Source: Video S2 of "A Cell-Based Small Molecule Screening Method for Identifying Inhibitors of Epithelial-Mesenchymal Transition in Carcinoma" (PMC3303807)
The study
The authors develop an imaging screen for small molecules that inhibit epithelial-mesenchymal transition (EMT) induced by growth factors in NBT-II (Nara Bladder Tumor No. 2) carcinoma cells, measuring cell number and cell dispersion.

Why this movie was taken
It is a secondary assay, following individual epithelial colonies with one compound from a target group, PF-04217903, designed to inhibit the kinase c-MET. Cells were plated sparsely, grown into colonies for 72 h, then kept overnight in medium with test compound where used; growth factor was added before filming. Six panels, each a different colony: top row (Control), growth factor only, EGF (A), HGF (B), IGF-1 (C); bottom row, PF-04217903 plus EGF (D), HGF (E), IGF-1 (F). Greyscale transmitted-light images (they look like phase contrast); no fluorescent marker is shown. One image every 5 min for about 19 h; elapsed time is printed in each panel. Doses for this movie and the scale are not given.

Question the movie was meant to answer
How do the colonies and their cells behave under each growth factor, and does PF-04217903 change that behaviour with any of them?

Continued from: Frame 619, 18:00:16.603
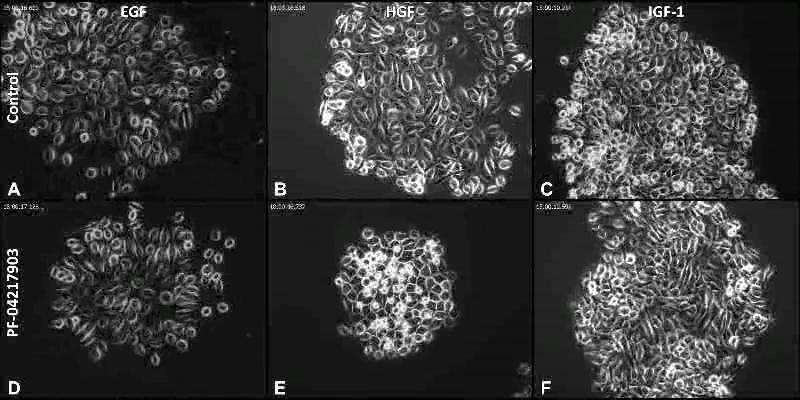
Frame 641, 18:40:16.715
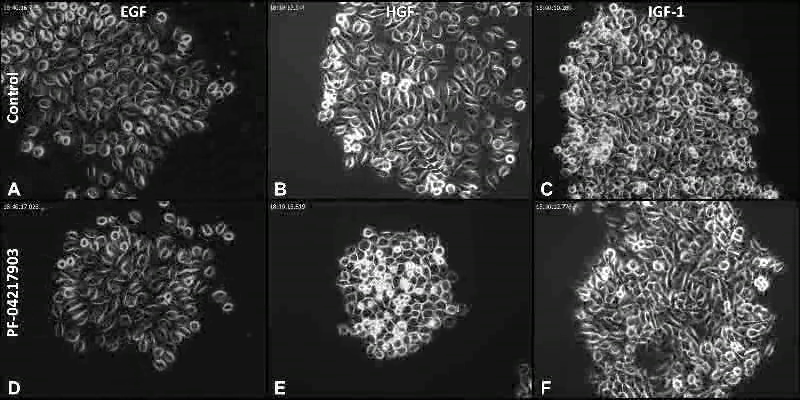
IGF-1 cells under PF-04217903 are losing their alignment again while a hole opens inside the sheet. The central parallel arrays persist until about 18:30, then give way to shorter, variously oriented cells. From about 18:25 cells part in the lower interior, leaving a sparse patch that remains at 18:40, perhaps where neighbours crawl apart faster than contacts re-form. A bright clump also bulges from the right flank, so cohesion varies locally even with c-MET inhibited.

HGF control cells move back into the upper-right space, though it stays loosely filled, and several bright cells gather centrally. Under drug, HGF cells keep their polygonal contacts; rim cells bulge slightly further at the right and lower left, but no cell is seen to leave.

EGF cells with drug lose their rosette and pack into a rounder colony, yet outliers remain at the upper right and right, so release still does not need c-MET activity. EGF control cells draw together while a small cluster stands off at the right.

IGF-1 control cells take back the left-hand straggler, with little net spread.

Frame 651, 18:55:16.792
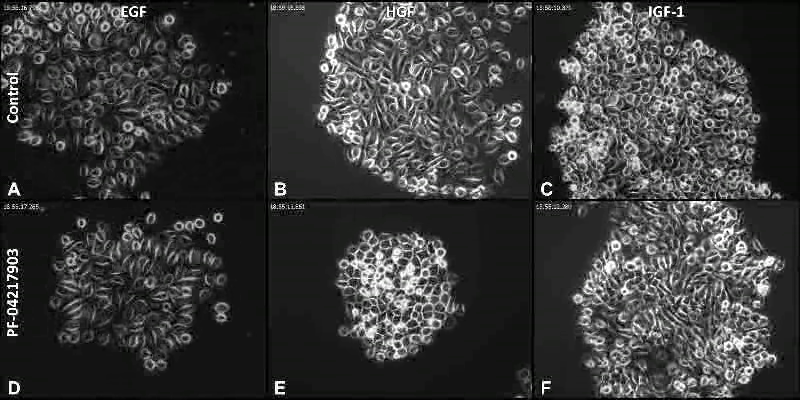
IGF-1 cells under PF-04217903 are closing the hole in their sheet: it narrows after 18:50 as neighbours crawl in, while elongated cells align again right of centre. Contacts therefore re-form without c-MET activity.

HGF control cells line the lower rim and flatten much of the left-hand clump, but thin out at the right, where a gap separates rim cells from the interior. Under drug, HGF cells keep their polygonal contacts, and the bulging right-rim cell draws back slightly rather than leaving.

EGF control cells take back most of the right-hand cluster by 18:45. EGF cells with drug loosen again, stretching apart inside and stringing round cells along the upper right.

IGF-1 control cells bulge slightly at the lower left.

Over 19 hours, EGF and HGF made contacts weak and renewable, while IGF-1 cells rearranged and doubled their visible colony area with little separation. Under PF-04217903, EGF cells stayed fully motile and IGF-1 cells sped up slowly from a still, polygonal sheet; only HGF cells stayed still, fitting selective c-MET blockade, although one initially different colony per condition cannot prove it.

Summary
NBT-II cells begin as cohesive epithelial islands. In other work, EGFR, c-MET and IGF-1R signalling weakens junctions and promotes crawling. Here, EGF cells push out lobes by 02:25, separate by 04:50 and scatter by 06:45, but many outliers later rejoin. HGF cells, already elongated at the start, roughen their rim from 04:50, form a ring around a sparse centre at 10:05, and then repeatedly refill and reopen it. IGF-1 cells rearrange and spread with little separation, at least doubling their visible area by 18:55.

Under PF-04217903, EGF cells still stretch and detach, clearly by 11:40, move at least as fast as untreated EGF cells and double their colony's area. IGF-1 cells begin as a nearly still polygonal sheet, gain speed over about 14 hours to match their control, and form transient aligned arrays, best seen at 15:50. HGF cells alone keep a polygonal mosaic and a similar outline, growing only about 40% in area and moving about a third to a quarter as fast as their control. The simplest mechanism is that blocked c-MET signalling leaves their junctions intact, while EGF and IGF-1 act through their own receptors; other work calls PF-04217903 highly selective for c-MET [PMC3382171].

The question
Largely. EGF and HGF loosen colonies into motile cells with weak, renewable contacts; IGF-1 gives spreading and rearrangement with less separation. PF-04217903 changes the HGF response most clearly: at 10:05, 14:15 and 18:55 the treated colony is compact and polygonal, while its counterpart is larger and loosened. Its polygonal start does not explain this: HGF-only colonies in two companion recordings also begin as flat polygonal sheets and end as widely separated cells, and the treated IGF-1 colony here leaves the same state. EGF spreading lags only in the first 2.5 hours under the drug, and no lasting dampening appears. The IGF-1 response starts more slowly than in its control, but that colony was also flatter at the outset. There is one drug-treated colony per condition, growth-factor-free controls are absent, and several colonies leave the field, so control areas are minimum values.

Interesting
First, scattering is reversible even with growth factor present: HGF cells empty and refill their interior, and EGF outliers rejoin with or without drug. In other work, NBT-II cells' growth-factor-induced EMT is reversible [PMC2375255]. Cells may retain adhesive capacity, as in partial EMT. Regrouping is not guaranteed, since companion HGF-only colonies ended more dispersed. I am confident of the behaviour, not the cause; track cells with tagged E-cadherin and test blocking antibodies.

Second, drug-treated HGF cells accumulate brightness and rounding while growth of the outline slows to about 6% between 14:15 and 18:55. Division without spreading could crowd them; mitotic delay, death or focus change could also contribute. IGF-1 cells held still by an IGF-1R inhibitor in a companion recording also accumulate bright round cells, so this may follow blocked motility rather than c-MET itself. Confidence is moderate for the pattern, low for the cause. Nuclear and cell-cycle reporters, a death dye and a drug-only colony would distinguish these.

Third, drug-treated IGF-1 cells repeatedly form and lose parallel arrays, while their left notch closes and reopens. Junctional force transmission may align them, or shape and crowding may suffice. Confidence is good for alignment, low for mechanism. Traction-force imaging with α-catenin depletion, and an IGF-1R inhibitor, would test it.

